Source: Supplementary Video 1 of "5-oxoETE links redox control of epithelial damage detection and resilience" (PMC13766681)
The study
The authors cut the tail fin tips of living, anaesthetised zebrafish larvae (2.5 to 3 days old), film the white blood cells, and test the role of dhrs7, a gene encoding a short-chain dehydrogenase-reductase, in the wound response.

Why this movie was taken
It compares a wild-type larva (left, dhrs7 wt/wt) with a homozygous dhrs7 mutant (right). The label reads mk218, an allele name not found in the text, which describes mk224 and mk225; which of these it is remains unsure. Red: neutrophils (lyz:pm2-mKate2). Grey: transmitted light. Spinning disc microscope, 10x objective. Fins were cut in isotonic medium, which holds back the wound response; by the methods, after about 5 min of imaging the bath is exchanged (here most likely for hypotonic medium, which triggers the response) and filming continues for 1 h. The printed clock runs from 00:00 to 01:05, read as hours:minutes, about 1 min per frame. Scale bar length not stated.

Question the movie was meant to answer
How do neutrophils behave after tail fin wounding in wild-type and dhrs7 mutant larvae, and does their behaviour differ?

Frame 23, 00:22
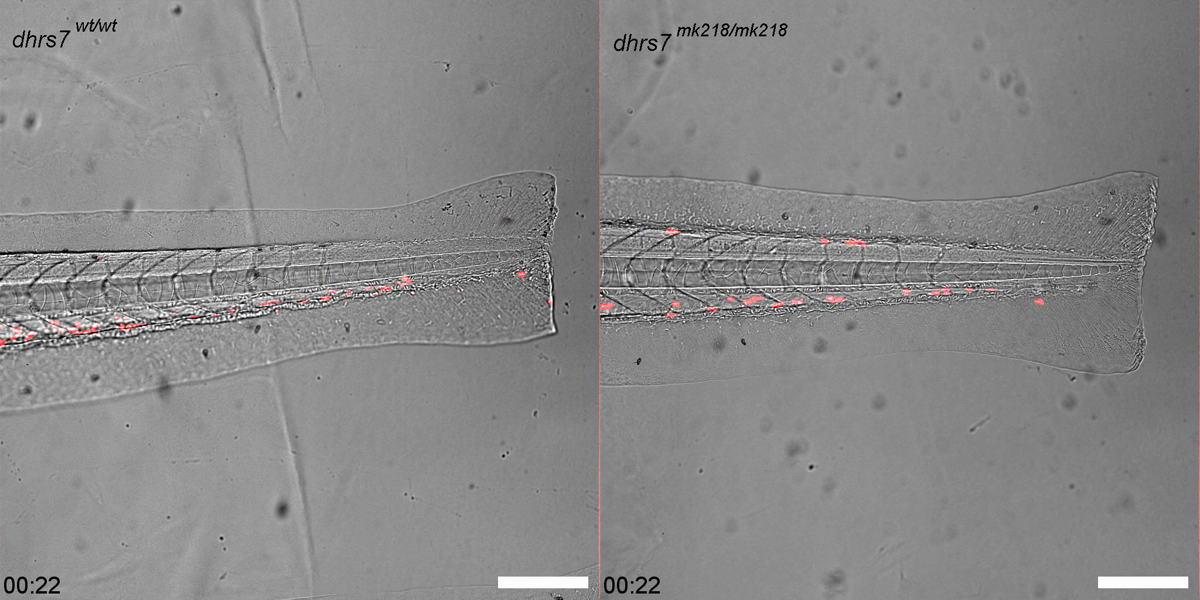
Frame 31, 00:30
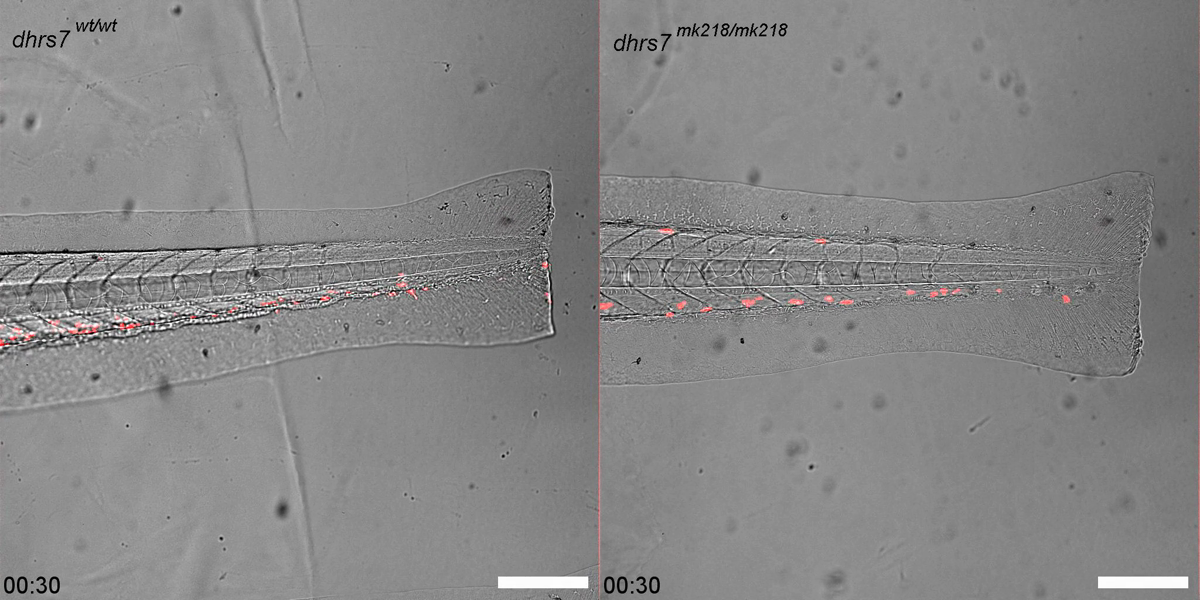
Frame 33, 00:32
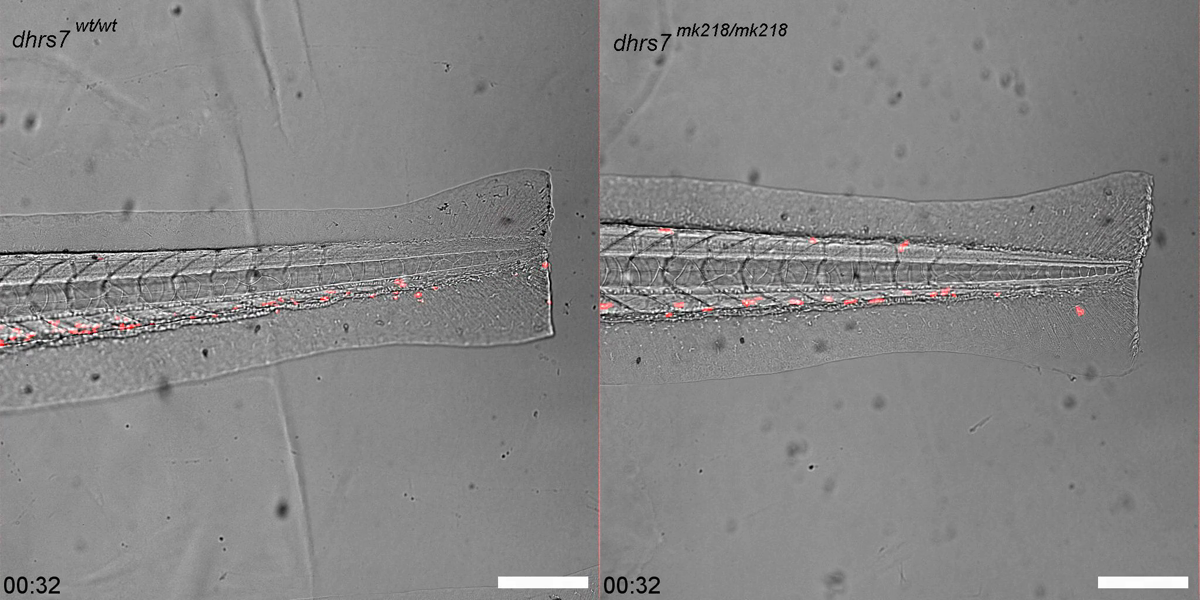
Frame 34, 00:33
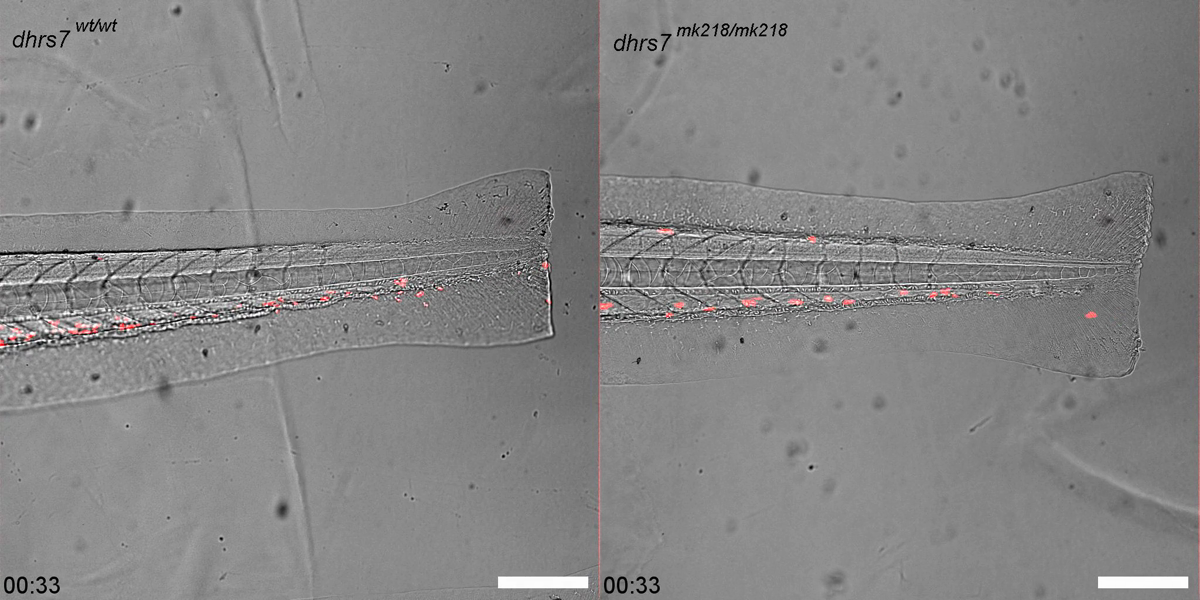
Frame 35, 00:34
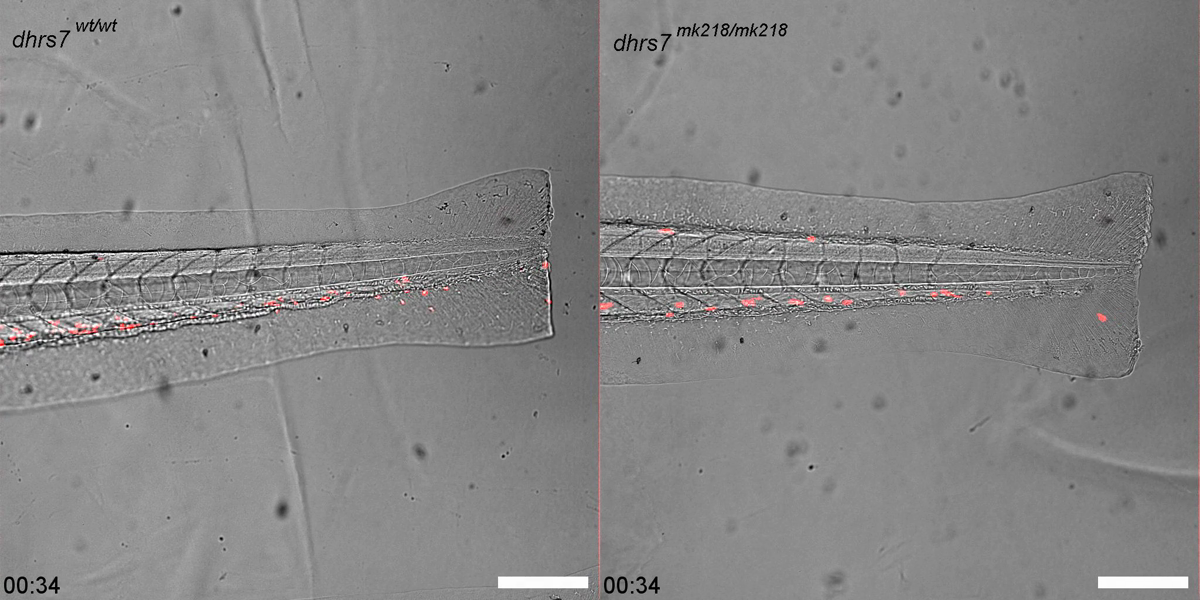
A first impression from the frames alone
The dhrs7 mutant differs in how many neutrophils commit and when, not clearly in whether a committed cell can crawl, home or stay. Frames show: the mutant leader leaves at about 00:16, later matches or exceeds the one-minute steps of early wild-type cells, reaches the cut at about 00:39 and stays. Its followers step out from about 00:39 and the first moves about as fast as the wild-type stream. By 01:05 roughly six wild-type cells are at or beside the cut, against one in the mutant and a second just short of it; most forward mutant cells hold position. Inference: loss of dhrs7 may reduce the reach or strength of a recruiting signal, or raise the threshold for leaving the niche, while sparing the crawling machinery. Wild type began with more cells near the cut, and there is one fish per genotype.

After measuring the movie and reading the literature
Mutant followers leave late, from fewer starting cells
In this one pair of wounded zebrafish larvae, all five mutant white blood cells that began near the cut did set off and crawled at roughly wild-type speed, but the four behind the leader advanced later than wild-type cells starting equally far away, and the mutant larva also began with about half as many cells near the cut.

Not testable here: whether any difference is caused by dhrs7. There is one labelled fish per genotype, no rescue and no measurement of the signal. My first timing test found no delay; better tests then did, and I changed my reading.

After the bath change neutrophils leave the tail's ventral row and crawl to the cut. The endpoint the reader described is real: at 65 min about six or seven wild-type cells are at or beside the cut, against one mutant cell and a second just short. The mutant leader leaves at 16 min, arrives at 38 and stays.

The claim that most forward mutant cells hold position is wrong. All five ventral mutant cells starting within about 205 px of the cut leave. What differs first is supply: 11 wild-type against 5 mutant cells within 210 px before the bath change. Wild-type timing applied to the mutant's starting positions predicts about two arrivals; one or two occurred. The lower count at the cut therefore needs no loss of commitment in this pair.

Timing is a separate matter. Comparing distance at the moment of onset gave no delay (+1.1 min, p=0.77), but several wild-type tracks began mid-movie, which hides one. With starting distance fixed at 12 min, four of four mutant followers advance later than the nearest wild-type cell, by 4 to 16 min, though the regressions give only p=0.08-0.16. Without linking identities, eight wild-type cells starting at 137-185 px advanced 68-111 px by 50 min, while three mutant cells starting at 145-191 px advanced 28-41 px. The leader was not late. Once moving, mutant cells are not clearly slower (3.8 against 4.3 px/min, p=0.42) or less straight.

In Video 2 the right-hand larva also starts with no neutrophil within 180 px, and its three front cells lag at 42 min; but its panels are unlabelled, and the left larvae of the two movies differ from each other by a similar amount. The delay may be variation between fish.

So the reader's title is half right: in this pair the difference is when, not crawling; how many commit is confounded by where cells began. A weaker or later-spreading signal fits and is already the paper's model, supported there by population counts in two alleles and an intact neutrophil response to added 5-oxoETE. I found no departure-time analysis in the passages read, and its figures could not be viewed. The nearest other study opened, on tlr2 and myd88 mutants, also finds fewer recruited neutrophils at unchanged speed.

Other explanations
1. Weaker or later-spreading signal (reader's idea and the paper's model). For: late followers, normal speed, and the paper's finding that neutrophils of mutants respond normally to added 5-oxoETE. Against: on-time leader; all near cells leave. About 50% for the delay.
2. Fish-to-fish variation, unrelated to genotype. For: one fish each; two presumed wild types (Videos 1 and 2) differ by a similar amount. About 35%.
3. Higher cell-intrinsic threshold. Could delay followers; argued against by the paper's added 5-oxoETE result, not tested in the movie. About 7%.
4. Relay: followers wait for the leader to reach the cut. Wild-type followers advance after the first arrival at 19 min, mutant followers after 38 min. Against: Video 2's left followers moved before any arrival, and its right cells stepped out with no leader. About 5%.
5. Slower crawling or imaging artefact (focus, tail shift, bath jump). Speeds overlap; tracks persist 30-60 min; bath change is at the same frame in both. About 3%.

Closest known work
PMC13766681 (opened): the same experiment. Same: fewer recruited leukocytes, intact neutrophil response to the ligand. Differs: endpoint counts. Left as new: late advance of followers at matched starting distance without clear slowing, in one pair, and unequal starting supply in the illustrative movie.
PMC7917198 (opened in passages): tlr2 and myd88 mutants, tail wound. Same: fewer neutrophils recruited, speed unchanged, cells separated by starting distance. Differs: other genes, directional persistence of distant neutrophils reduced, 1-3 h after wounding.
PMC12916771 (not opened; search opening): about 50 um/s osmotic wound signal acting on vessels; far faster than the headward spread of departure here (inference).
PMC7604347 (not opened; search opening): compares migration after heart and tail-fin injury.

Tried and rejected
My own first conclusion, that mutant timing equals wild type at matched distance, was withdrawn after the fixed-start and identity-free tests. Repeat, bath-change and brightness checks gave no artefact explanation. Automatic linking broke in crowded wild-type clusters and swaps are possible, hence the identity-free test; rank order assumes no overtaking. Arrival from 140-190 px, 5/7 v 1/3, p=0.5, uninformative. Far-zone reach: too few mutant cells. First script failed on a missing module. Macrophage movies not tracked. Tests that cannot be run here: many sibling larvae, tissue-specific rescue, signal measurement.

